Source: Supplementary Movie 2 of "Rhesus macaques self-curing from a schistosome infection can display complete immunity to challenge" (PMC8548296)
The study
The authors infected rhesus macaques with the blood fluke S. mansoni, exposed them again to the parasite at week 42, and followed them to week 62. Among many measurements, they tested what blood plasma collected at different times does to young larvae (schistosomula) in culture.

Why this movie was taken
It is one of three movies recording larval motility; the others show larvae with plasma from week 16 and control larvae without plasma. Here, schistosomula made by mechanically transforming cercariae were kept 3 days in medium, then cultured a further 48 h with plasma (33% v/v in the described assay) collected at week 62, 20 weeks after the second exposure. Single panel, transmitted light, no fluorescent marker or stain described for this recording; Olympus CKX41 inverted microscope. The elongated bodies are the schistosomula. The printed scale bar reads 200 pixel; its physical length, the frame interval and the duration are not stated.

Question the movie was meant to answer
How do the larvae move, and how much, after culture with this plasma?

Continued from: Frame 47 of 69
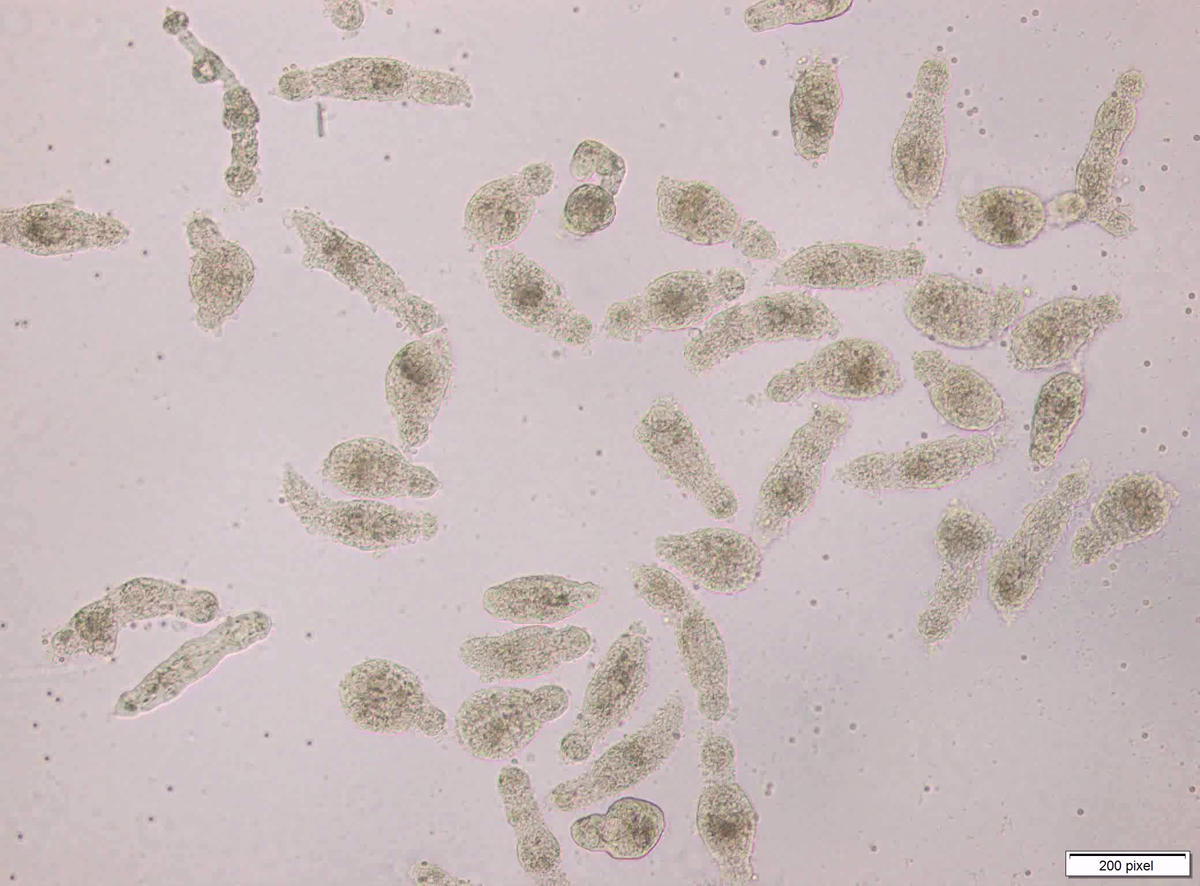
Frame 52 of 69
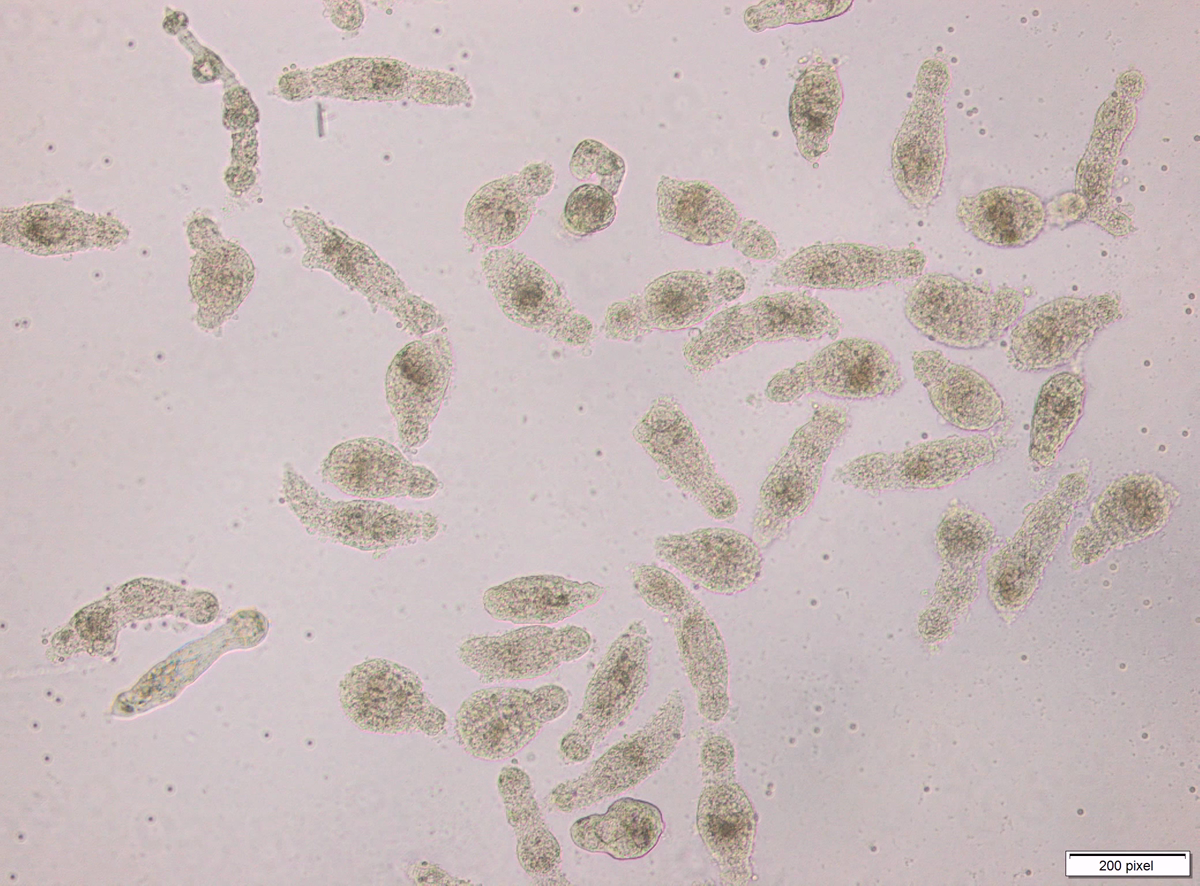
The translucent larva ends its quiet phase with a strong squeeze just behind the knobbed end. The body first shortens a little as the shallow waist deepens; then the waist becomes a long, smooth, pale neck, while the knob swells into a round bulb. Even allowing that this last step probably spans about two frame intervals, it is far faster than anything in the quiet phase. Circular muscle has probably tightened along this stretch, driving fluid into the bulb, where the wall yields, and pushing granular tissue the other way. That would explain why granular material now lies mainly in the half behind the dark-filled cap, whose tip moves outward only slightly.

The same end also swelled into a bulb after the first lengthening, so this second refilling strengthens the case for a repeating cycle, though its timing looks irregular. Coloured fringes inside the larva fit fast movement during image capture, so its internal texture is less reliable here. It still does not crawl.

The pear-shaped larva continues its slow squeeze, and a small bump rises at its broad end. The stout larva's dark inner mass also gathers more tightly. The granular neighbour and the rough-edged larvae hold their shapes.

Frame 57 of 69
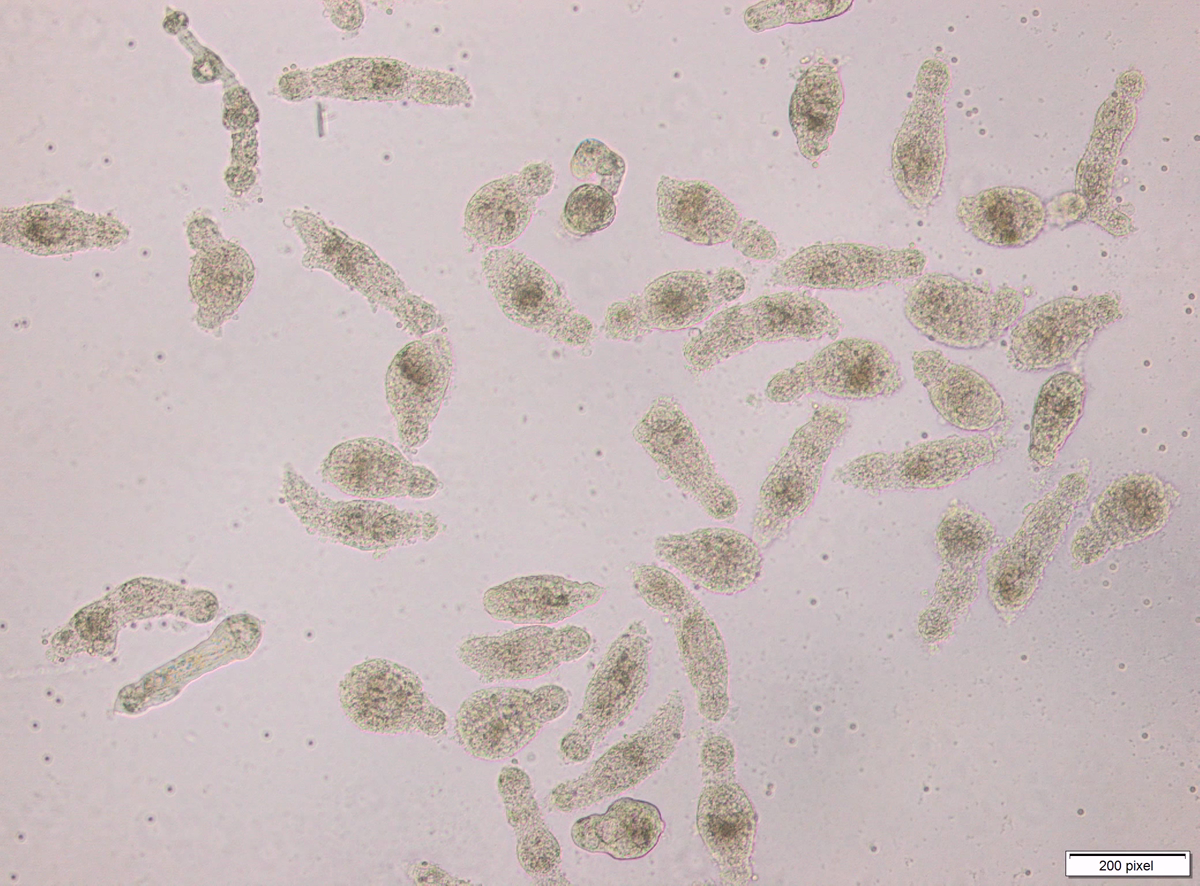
The translucent larva is releasing the tight neck behind its bulb and spreading the squeeze along its trunk. The trunk narrows gradually over several frames; then the neck fills and the bulb merges into a longer club, leaving a more even tube. Circular muscle has probably relaxed at the neck and tightened around the trunk, letting some fluid and soft tissue flow back toward the club and into the capped end, which also widens.

The bulb end draws in steadily, and the capped end follows slightly in the last step, so longitudinal muscle is probably shortening the body at the same time. Wavy lengthwise lines now run through the neck and trunk, which fits wrinkling under that shortening, though muscle fibres remain possible. A shallow dip still sets off the granular cap at the opposite end.

A club also formed after the first lengthening, but this time the body stays nearly straight and the opposite end stays blunt, so the cycle varies. The larva still does not crawl. The bump on the pear-shaped larva persists and becomes clearer, and the rough-edged larvae remain still.

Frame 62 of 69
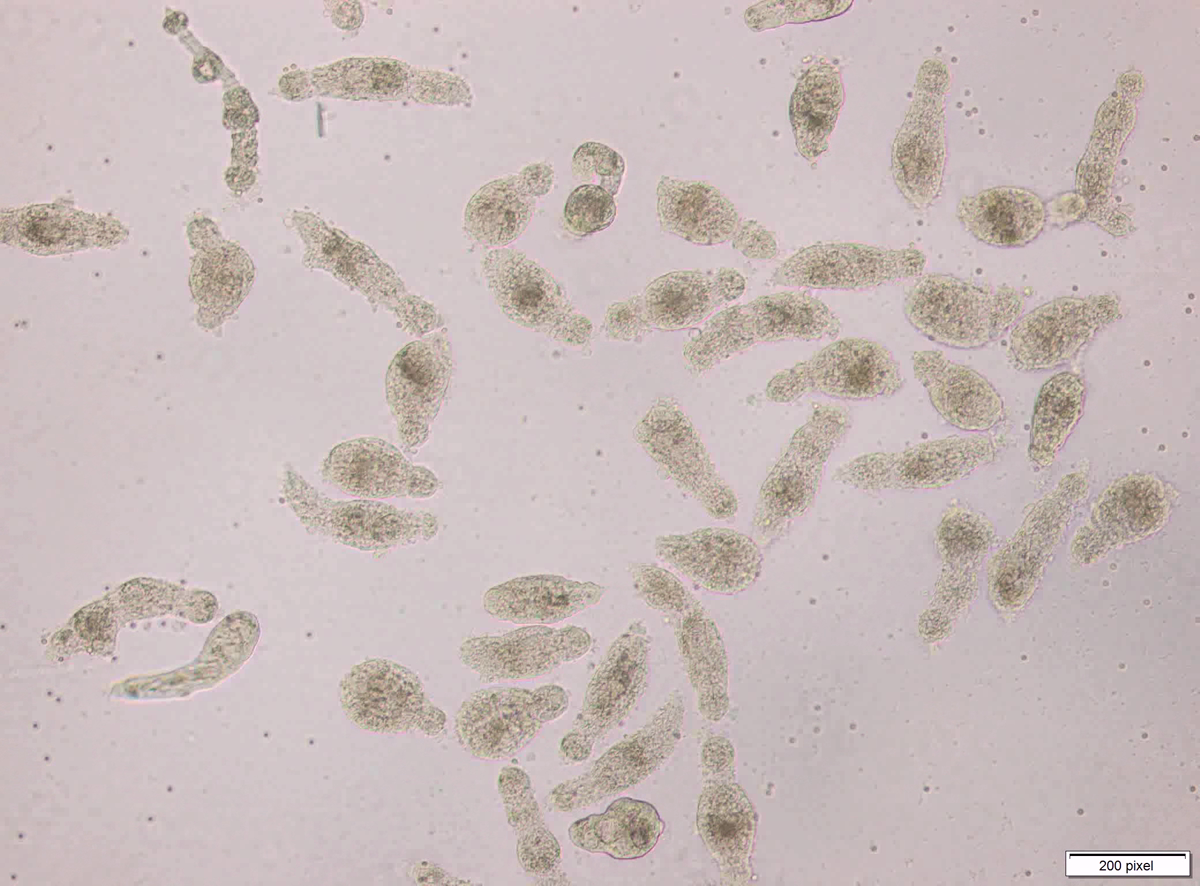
The translucent larva has squeezed its capped half and then bent, repeating the order of its first round. The capped half slims progressively, and a clear pointed tip pushes out beyond the dark granular material that had filled the cap, while the club lengthens. The half then swings toward the granular neighbour, tapering further, and the club fills into a broad oval with granular tissue inside. Circular muscle has probably tightened along the capped half and driven fluid and soft tissue into the club, whose wall yields. Stronger longitudinal shortening on the inner flank would then curve the body.

My last note treated the straight body and blunt end as a variation, but the bend and taper had only come later. This strengthens the case for a repeated motor sequence, though its timing remains uncertain. Fringes at the swinging tip fit fast movement, so its exact shape is unreliable. The club end stays nearly in place, so the larva pivots without crawling.

The folded larva's free limb sinks toward its rounded half again, as it did during the mover's last lengthening. The rough-edged larvae remain still.

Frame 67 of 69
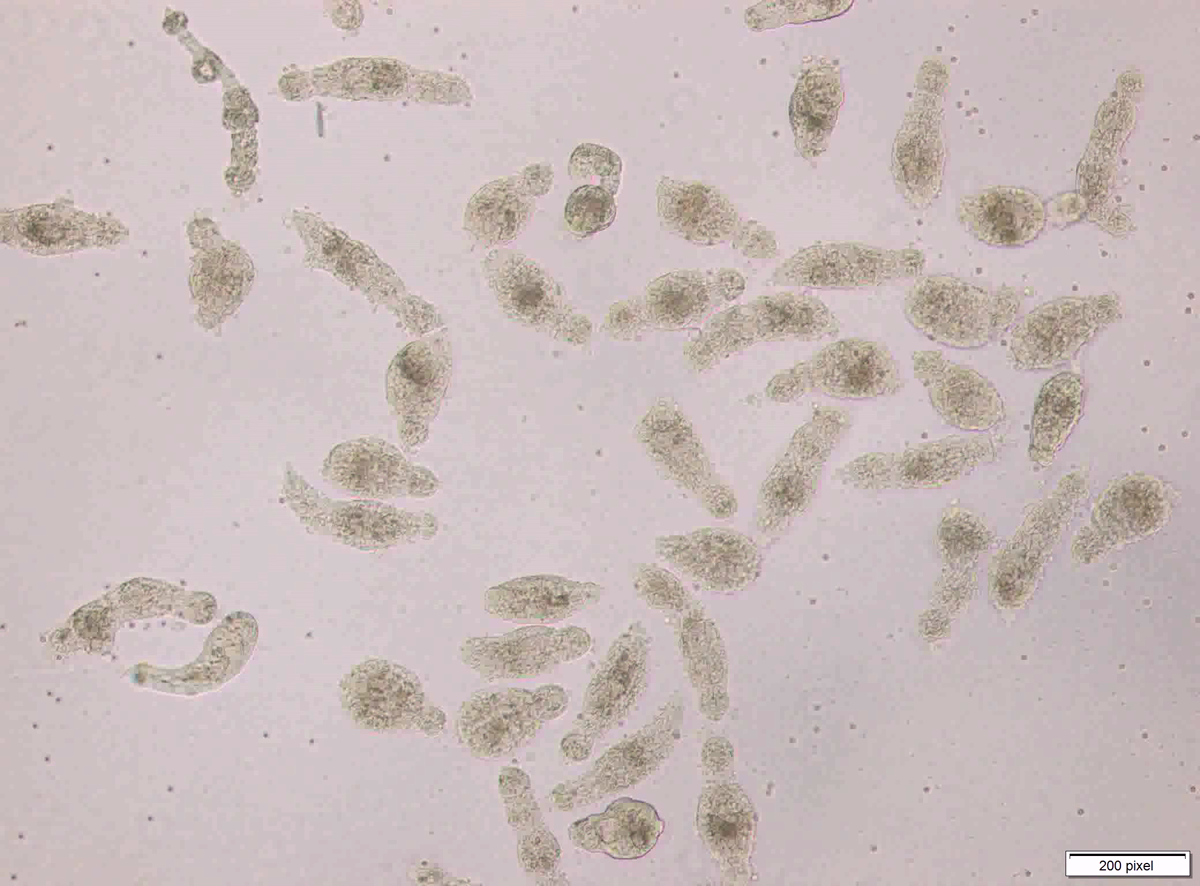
The translucent larva deepens its bend toward the granular neighbour and now shortens as well, drawing in the swinging end instead of stretching it to a point. That end pulls back and curls inward, slows, then retracts further as its tip becomes a small blunt cap with dark granular material inside. Longitudinal muscle is probably contracting more strongly along the inner flank, while circular muscle keeps the swinging half slim.

The club end stays almost in place and still full, with coarser internal contours that fit tissue being bunched as the body shortens. In the first round the bend also came with some shortening, but the tip ended sharp, so my last note overstated how closely the sequence repeats: the squeeze and bend recur, but the tip behaves independently. The faint strand fixed to this tip since the start is carried along with it. The larva gains no ground.

The folded larva makes its largest movement of the film: its free limb sinks further and its outer bend draws inward over several frames, while its rounded half stays fixed. The granular neighbour shifts very slightly without changing shape, probably nudged, and the rough-edged larvae remain still.

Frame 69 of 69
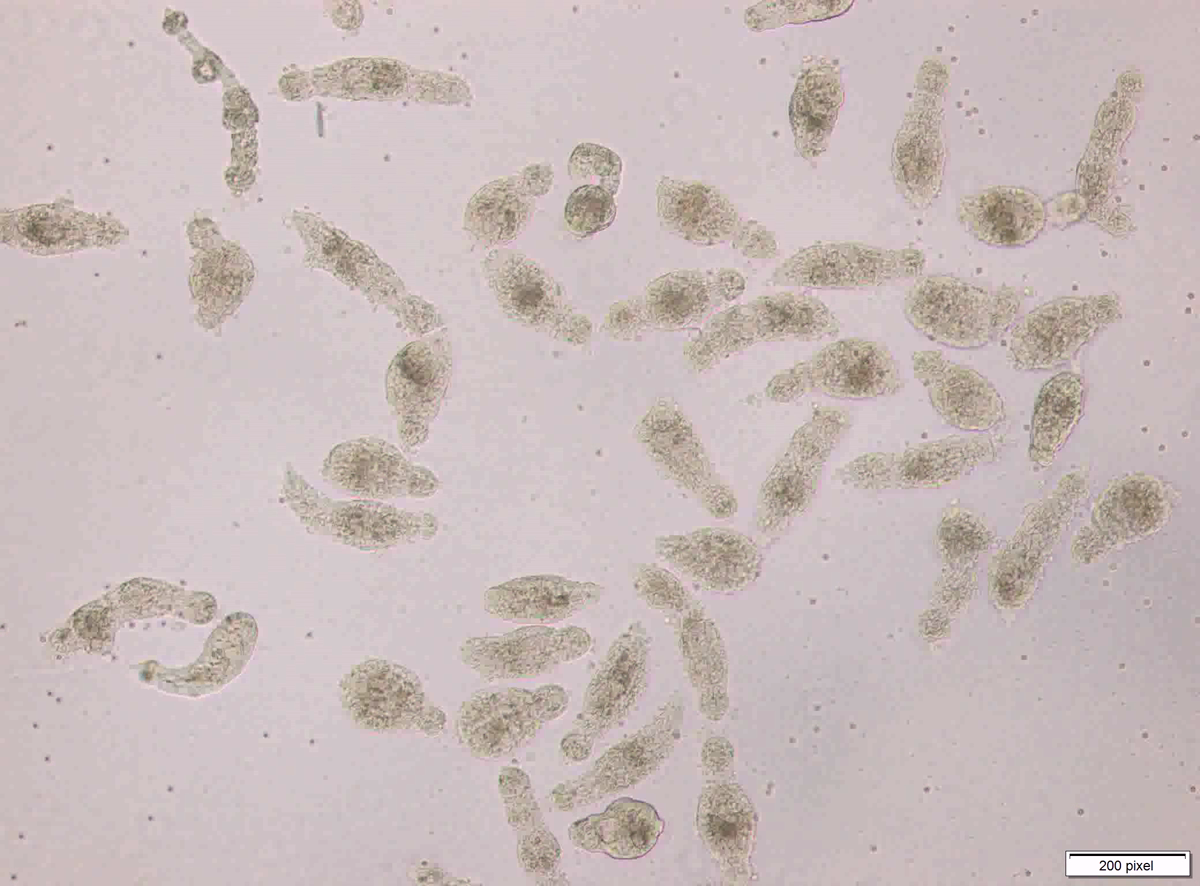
The translucent larva ends the recording still contracting: it draws its swinging end farther in, and the dark-filled tip rounds into a small knob set off by a neck. The bend persists and the half behind the knob thickens slightly, while the club end stays in place. The body is now roughly a third shorter than at its fullest stretch. Longitudinal muscle is probably still shortening the swinging half. Circular muscle, which I suggested was keeping it slim, now seems to yield along most of it and to tighten only at the neck. The film stops before showing whether this neck starts another lengthening.

Over the whole movie, this larva squeezes, stretches and bends repeatedly without crawling, so its nerves and muscles still work together after 48 h with week-62 plasma. At least three others still contract, but feebly: the folded larva rocks its free limb, the pear-shaped larva squeezes its broad end, and the stout larva shifts its inner mass. All four have fairly sharp edges, whereas the rough, granular majority never visibly changes shape, which fits widespread paralysis or death. In the separate control recording without plasma nearly all larvae move, so handling and culture alone are unlikely to explain this stillness. One short field cannot exclude slower movers, and why these few escaped, perhaps through a more intact tegument, remains unknown.

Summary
Schistosomula move by working circular and longitudinal muscle against their own fluid and soft tissue, inside a continuous tegument. Here one translucent, smooth-edged larva still does this vigorously. Only frame numbers are known, and every fifth frame is a copy, so its speed cannot be given and its apparent holds are not real pauses. It squeezes one end (frame 7), lengthens (12–14), then shifts volume between its ends and bends, shortens and tapers (17–22). It refills, straightens and stretches into a slim tube (26–33), then shortens and nearly rests (37–47). A tight neck and bulb follow (52), then a club (57) and a second bend (62–69), which leaves it roughly a third shorter than at full stretch. Circular squeezing and uneven longitudinal shortening probably drive these changes. Squeezing and bending recur, but not identically, and a regular rhythm is unproven. The larva never crawls. At least three others move feebly: a folded larva rocks its free limb (clearest at 27–31 and 57–67), a pear-shaped larva squeezes its broad end (from 47), and a stout one shifts its inner mass. The rough-edged, granular majority keeps its shape throughout, which fits paralysis or death; loss of motility with a granular body is a standard sign of death in these larvae (PMC11588701).

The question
After culture with week-62 plasma, one of roughly 45 larvae in this field moves strongly and at least three move weakly; two more may shift slightly. The strong mover stretches, squeezes and bends in place; frames 1, 22, 33, 47 and 69 show its range. The companion recordings give context. Without plasma nearly all larvae stretch and bend, and about 70% of the larval area changes over 36 frames, against about 3% here. With week-16 plasma, almost nothing moves except one larva at the edge of the field. So motility here is far below the control and a little above the week-16 field. These are single fields with unstated frame intervals, so they cannot establish a difference between weeks 16 and 62, prove that antibody or any other plasma component is the cause, or exclude slower movers.

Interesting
First, movement goes with a sharp outline: the strong mover and the three feeble ones all have fairly sharp edges, while the rough, granular larvae are still. Tegument integrity and muscle function may fail together, or larvae that bind less antibody may keep both. The association is clear in this field; the cause is a guess. Staining for bound IgG and complement, with a viability dye, would test it.

Second, survival seems graded rather than all-or-none, since the folded and pear-shaped larvae contract only slightly. They may be on their way to paralysis, or partly protected. I am confident that they move, but not of what comes next. Time-lapse from plasma addition with a membrane-integrity dye would test it.

Third, the mover bends with one end nearly fixed yet gains no ground. Control larvae also mostly stretch and bend in place, so lack of travel alone is not a sign of plasma damage; a smooth dish may simply offer no grip. Comparing control and plasma-treated larvae on plain and matrix-coated dishes would help.

